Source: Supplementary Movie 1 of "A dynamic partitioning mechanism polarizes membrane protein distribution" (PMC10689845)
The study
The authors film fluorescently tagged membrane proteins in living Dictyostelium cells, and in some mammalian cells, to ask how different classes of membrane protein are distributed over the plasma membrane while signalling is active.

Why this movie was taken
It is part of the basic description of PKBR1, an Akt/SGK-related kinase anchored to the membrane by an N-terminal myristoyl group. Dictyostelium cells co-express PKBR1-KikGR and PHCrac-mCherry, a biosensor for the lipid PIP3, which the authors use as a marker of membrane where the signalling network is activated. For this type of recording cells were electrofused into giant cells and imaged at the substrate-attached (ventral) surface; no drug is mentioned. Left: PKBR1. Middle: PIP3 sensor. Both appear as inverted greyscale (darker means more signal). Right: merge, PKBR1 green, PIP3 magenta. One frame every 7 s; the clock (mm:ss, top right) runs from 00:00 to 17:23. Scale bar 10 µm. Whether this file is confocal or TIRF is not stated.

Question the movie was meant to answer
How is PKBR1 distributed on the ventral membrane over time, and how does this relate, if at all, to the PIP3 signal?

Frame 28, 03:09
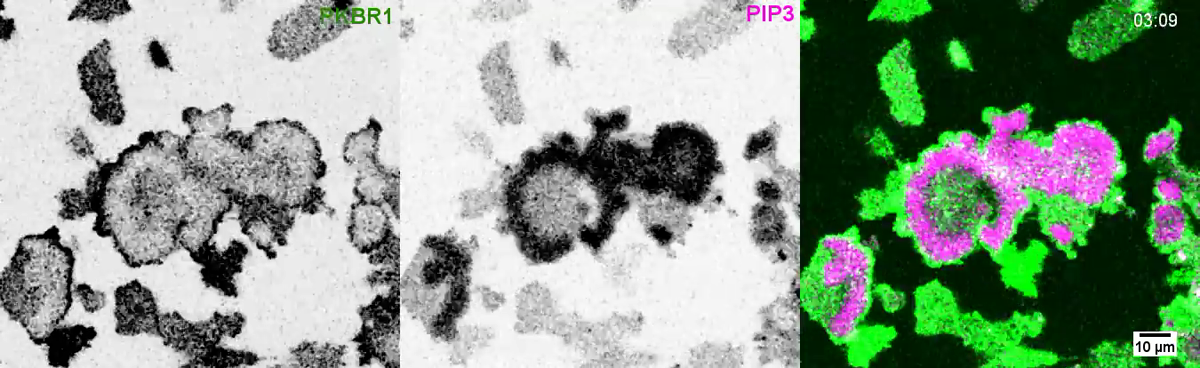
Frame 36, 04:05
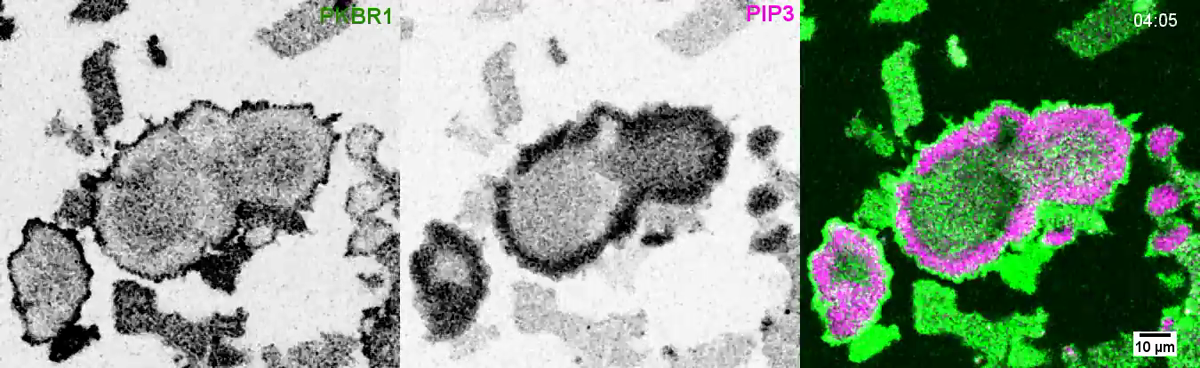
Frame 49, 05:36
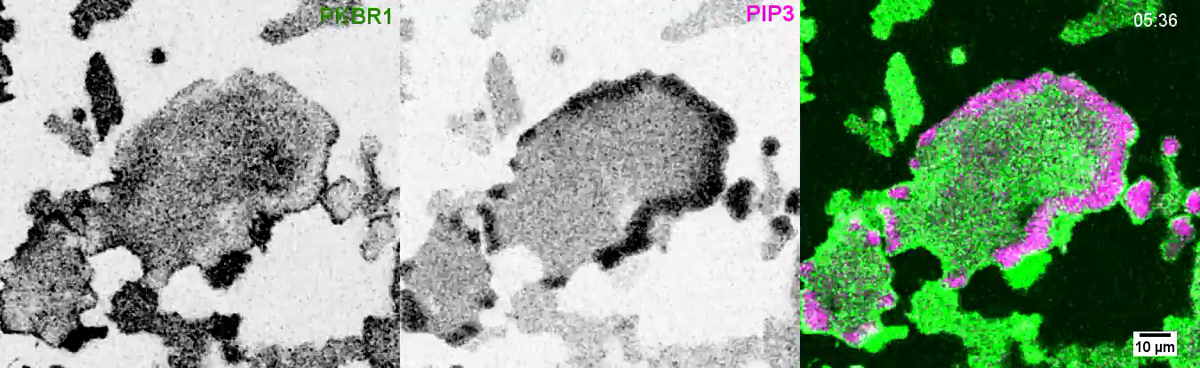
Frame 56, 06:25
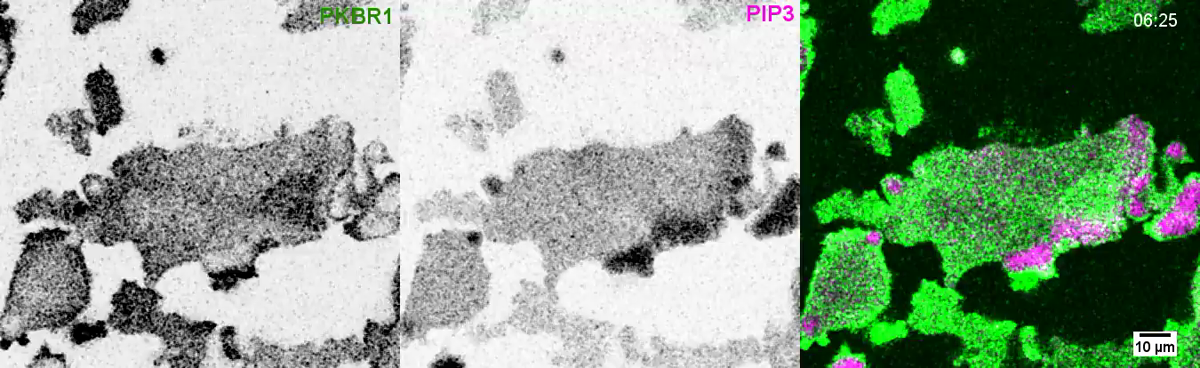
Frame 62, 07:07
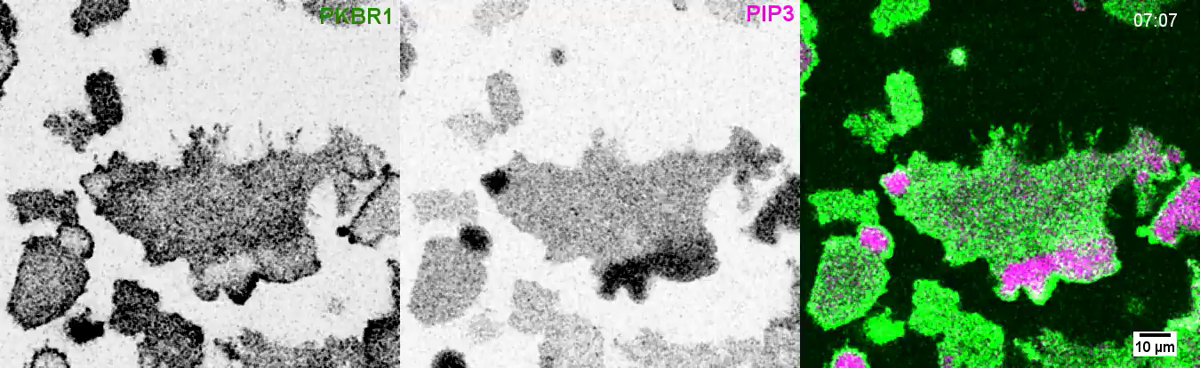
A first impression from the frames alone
PKBR1 briefly overlaps high PIP3 where activated membrane is enclosed by fronts. Frames: complementarity is poorest where fronts meet. In the merge these zones look mixed (high PIP3 with much PKBR1), while isolated bands and patches look cleanly depleted. Inference: if PKBR1 leaves by lateral movement, membrane trapped between fronts has a long escape path, so exclusion should be slow there. If it simply dissociates locally into the cytosol, geometry should matter little. Natural collisions could therefore discriminate between the two mechanisms the notes leave open. Alternatives: PKBR1 returning as activation begins to end, or a fold or cell overlap at the seam.

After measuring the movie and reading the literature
Membrane-anchored kinase lingers where two waves meet
In one giant cell, a line of the membrane-anchored kinase PKBR1 outlasted the arrival of the activation signal for about one to three frames (7-20 seconds) where two waves closed on a strip of resting membrane, but a test over all such meetings did not show that this is a general rule.

PKBR1 normally leaves membrane where PIP3 rises. The first reader saw exclusion fail briefly where fronts meet and proposed that PKBR1 trapped between fronts has nowhere to go.

What counts against a general rule comes first. I compared each enclosed event with what isolated fronts would give at the same PIP3, edge distance and earlier levels. In this movie 42 of 66 enclosed events kept more PKBR1 than expected, but the excess is all late: 24 of 30 from frame 108 on and only 18 of 36 before. PKBR1 is then rising throughout the active zone, so refilling is a sufficient account. The synthetic anchor PKBR1N150 gives 24 of 41, not significant. The uniform receptor cAR1, which should be flat, gives 6 of 9. Earlier pooled averages looked stronger because they pool correlated pixels. Nearly all events, 62 of 66, lie in one connected cell mass.

What is seen is narrower. At one seam, between frames 20 and 26, a ring and a broad wave close on a strip of resting membrane. One frame after closure PIP3 in the strip is 211, yet PKBR1 is 166 against 50 in the flanks; over the next three frames it is 125-141 (images). No line exists before the waves approach, which argues against a fold. The strip brightens only modestly beforehand, from 1.06 to 1.19 of quiescent membrane. At the second site the arm seam shows a brief overlap at frames 114-116, but the broad overlap by frame 120 is largely refilling.

The mechanism is untested here. No shuttling protein and no membrane marker could be followed through real collisions. Lateral trapping fits the seam. It fits the authors' simulation, where merging fronts retain the lipid-anchored species (149-154 versus 131-134) and almost none of the shuttling one. It also fits their photoconversion of PKBR1 ahead of single fronts. But most PKBR1 still leaves the gap before it closes, by a route the movie cannot show.

The paper reports lateral partitioning and accumulation ahead of simulated waves; in what I read it does not discuss collisions. The nearest known result is lipid-anchored streptavidin gathering where MinDE waves collide in vitro (PMC6158289). What is left as new is one transient ridge in a living cell: a new case of a known kind, with modest confidence.

The decisive test is PKBR1, PTEN or CynA, and a uniform marker through many collisions, matched for activation age and for time in the recording.

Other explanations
1. Refilling or a late shift in PKBR1 level. About 65% as main cause of the late excess and of the broad overlap at frames 117-120. FOR: the event excess is confined to frames 108 on (24 of 30 versus 18 of 36); active-zone PKBR1 climbs generally. AGAINST for site 1: PIP3 is still rising there while PKBR1 falls.

2. More membrane, a fold or edge geometry in enclosed zones. About 20%. FOR: cAR1 is 6 of 9 positive, median +16, and about 6% brighter in enclosed zones even before onset. AGAINST: cAR1 retained fraction 0.97 versus 0.92, p=0.097; only 3 of its 9 events still have PIP3 above 140; at site 1 there is no line before the waves approach.

3. Ordinary delay in exclusion, or channel delay. About 25% at site 1. FOR: isolated fronts also take 2-3 frames to clear, and the paper reports slow-moving PKBR1 in resting membrane. AGAINST: isolated fronts average 112 at age 1 and 96 at age 2; the seam is 166 one frame after closure.

4. Local dissociation. About 10%. AGAINST: published photoconversion; untested here.

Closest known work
Nearest opened: PMC6158289 (Ramm 2018, by keyword). Same: lipid-anchored streptavidin accumulates where MinDE waves collide; a peripheral construct stays homogeneous. Differs: in vitro, lasting gradients over more than an hour. Left as new: one transient ridge in a living cell, overlapping PIP3 for one to three frames.

PMC10689845 (source, opened): lateral partitioning and ahead-of-wave accumulation; no collision analysis found.

PMC3199247 (opened by keyword): actin waves and PTEN exclude each other; no trapping at collisions in the passages returned.

PMC6203803, PMC12380181: seen in searches only, not opened.

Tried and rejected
- A general claim from pooled pixels and unmatched events: withdrawn after the matched event test. A first attempt at that test failed on an import.
- Conservation of PKBR1 across the seam: the ±12 px sum is steady (about 2600-2900), but the fitted excess is not and the window includes refilling flanks.
- A diffusion coefficient from ridge width: sigma 1.06 µm at frame 26, 1.49 at 27, then 1.5-2.5 and noisy.
- cAR1 as a clean negative: it leans positive and is underpowered.
- CynA movie: no PIP3 channel, 16 frames. Gβγ: patches stay apart in the frames viewed.
- Movie 4 has image shifts in its first part, and one large event involves an edge or neighbour.

